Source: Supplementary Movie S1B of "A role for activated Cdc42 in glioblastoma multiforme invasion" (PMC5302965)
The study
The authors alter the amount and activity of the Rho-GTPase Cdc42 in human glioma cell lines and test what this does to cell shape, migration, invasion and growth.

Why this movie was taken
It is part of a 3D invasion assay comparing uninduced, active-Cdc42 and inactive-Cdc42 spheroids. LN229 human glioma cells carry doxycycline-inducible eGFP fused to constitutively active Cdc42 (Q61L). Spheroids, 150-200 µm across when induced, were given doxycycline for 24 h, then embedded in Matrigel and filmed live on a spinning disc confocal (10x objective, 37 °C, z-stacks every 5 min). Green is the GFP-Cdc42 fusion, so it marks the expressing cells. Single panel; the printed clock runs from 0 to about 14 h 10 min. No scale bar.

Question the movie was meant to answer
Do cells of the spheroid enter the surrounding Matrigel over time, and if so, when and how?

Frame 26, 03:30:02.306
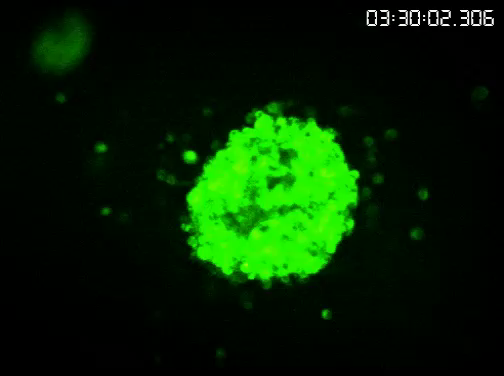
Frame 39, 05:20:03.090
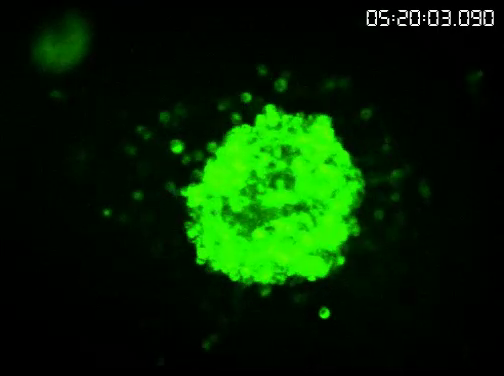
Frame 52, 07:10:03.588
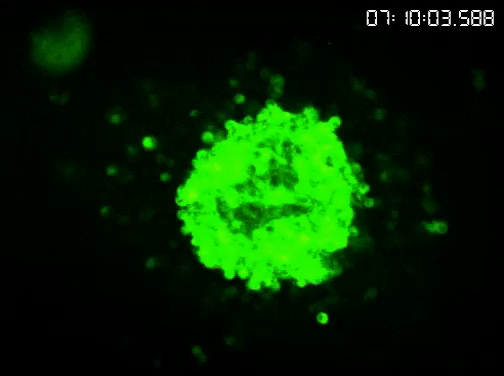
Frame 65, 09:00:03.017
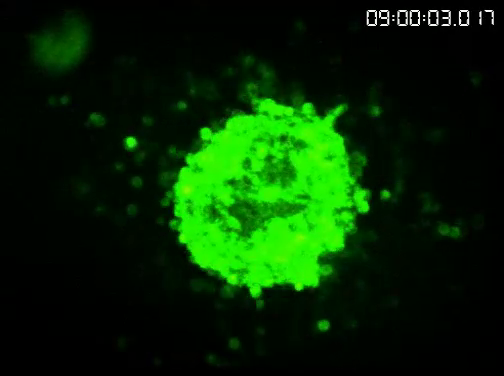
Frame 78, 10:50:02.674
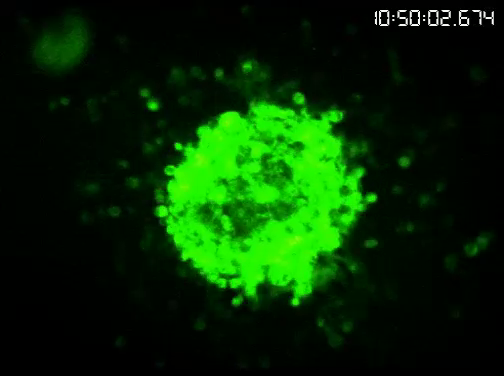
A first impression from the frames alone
Glioma cells with Cdc42 held on leave as scattered round cells rather than as protrusion-led strands. Seen: separate round cells gather beside the rim from about 02:20, some clear it by 05:20, and the halo keeps growing to 14:10. Elongated cells and short files are a minority and appear mostly late. Known: active Cdc42 promotes filopodia, N-WASP-driven actin assembly and polarity, so spiky leader cells would be the simple expectation. Inference: a Cdc42 that cannot cycle may dissolve contacts without giving a stable front, so cells disperse round. Poor grip on a laminin-rich gel is an alternative, and round cells were already present at the rim at the start.

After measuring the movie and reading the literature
Glioma cells scatter early as mostly round bodies
In one spheroid of glioma cells with permanently active Cdc42, cells leave from about 2.5-3 hours as mostly round-looking bodies, but a test shows that this movie would hide thin processes, and some early links and short files are visible.

The decisive test came out against the strong claim. When I added thin 25-px tails to synthetic round bodies, the shape classifier still called 101 of 108 round. This 10x, compressed movie therefore shows the form of cell bodies, and cannot show that cells leave without protrusions.

What is seen is one spheroid of LN229 cells with Cdc42 locked active; Figure 5B prints the same field. Cells gather beside the rim at about 2.5-3 h and move outward. Bodies outside the core rise from 11-13 in the first 2.7 h to 28 at 5.3 h and 58 at 14.2 h. Drift is at most 3.4 px, and 88% of 86 longer tracks end farther out. About 11 loose bodies were there at the start.

Most bodies look round: 461 of 568 detections at 2-5.4 h and 790 of 1144 at the end, with elongated ones rising from 3% to 9%. Of 8 tracks that cross from rim to gel, 5 keep a compact body, 1 travels in a pair or file and 2 are irregular; one of the compact five was already separate at the start.

Against round scatter as an alternative to protrusions and files stand early examples: a thin link to the rim at frame 26, a curved file at frames 22-32, and a band joining a cell to the rim at frames 33-39. Late strands follow, and Figure 5B at 15 h shows streaks.

The DN spheroid sheds no clear halo. The uninduced one shows flat, spread cells late, but in bright field and possibly on the glass, so it cannot settle shape. No second active-Cdc42 movie exists.

The paper reports timing (3.7, 10 and 16 h) and no clear rise in 3D proliferation; I found no scoring of shape. The surprise is also weaker than it seems. Cdc42 supports rounded-amoeboid invasion through DOCK10, N-WASP and PAK2, and Dock10 makes HeLa cells rounder yet rich in filopodia. Spheroids that release single amoeboid cells are known after formin loss. In colon cells the direction is opposite.

My judgement: early scatter as mostly round bodies is confirmed in one spheroid; exit without protrusions or files is not. Whether active Cdc42 causes the shape, and whether contacts dissolve without a stable front, is untested. Membrane imaging at high resolution, with active, wild-type and GFP-only spheroids filmed alike, would decide it.

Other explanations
Tests that these need (membrane marker at high resolution, myosin/ROCK and protease inhibition, GFP-only and wild-type Cdc42 spheroids, adhesion markers) cannot be run on these files.
1. True rounded (amoeboid-like) migration driven by active Cdc42, about 20%. For: 5 of 8 exit tracks compact; Cdc42 supports rounded-amoeboid movement through DOCK10, N-WASP and PAK2 (review). Against: links and files; no bleb or myosin data.
2. Cdc42 that cannot cycle dissolves contacts without making a stable front (first reader), about 7%. For: scatter of single bodies. Against: linked cells and late strands; more focal adhesions in 2D.
3. Loosely attached cells simply shed, about 10%. For: about 11 free bodies at time 0, one of the 8 exit tracks was already separate, and round cells sit on the control rim. Against: the halo grows fivefold and 88% of long tracks go outward.
4. Poor grip on laminin-rich gel, about 3%. Against as sole cause: control cells become flat and spread late in the same gel, though perhaps on the glass.
Artefact as the whole explanation of the halo is rejected; optical hiding of processes is not.

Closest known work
Nearest, opened: PMC5423224 (review, passages read): Cdc42 supports rounded-amoeboid migration via DOCK10, N-WASP and PAK2 (citing Gadea 2008, original not opened). Same: Cdc42 activity and round invasion. Differs: cited work is in melanoma and concerns the activator DOCK10; no locked-on Cdc42 in glioma spheroids.
PMC4434814 (opened): inducible Dock10, a Cdc42/Rac1 activator, makes elongated HeLa cells rounder yet filopodia-rich. Differs: 2D, a GEF.
PMC3938721 (opened): mDia2-depleted ovarian spheroids release single amoeboid cells, scored by elongation index; about 40% round and 60% elongated among invading cells. Differs: formin loss, collagen.
PMC3492328 (opened): raising Cdc42/Rac1 activity with ROCK inhibition makes colon cells elongate and invade less; active Cdc42 said to inhibit invasion (data not shown). Opposite direction.
PMC5302965 (opened): same movie; timing, not shape.
PMC8253101, PMC8533830: abstract openings only.
Left as new: only a description of mostly round bodies leaving one CA-Cdc42 LN229 spheroid.

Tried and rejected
First detection script returned nothing; replaced. Aspect ratio of separable bodies alone rejected, since merged objects are left out; second classifier with spike-ins used. That classifier was then tested on bodies with thin tails and failed to see them (101 of 108 called round), so roundness was narrowed to the cell body. Drift, bleaching and splicing as source of the halo rejected. Wrong movie (DN) rejected. Shape comparison with the control not attempted, since bright field and GFP are not comparable. Tracking gives only 8 full exits, can swap neighbours, and one began as an already separate cell. Searches found no direct match; this is a limited title/abstract search.

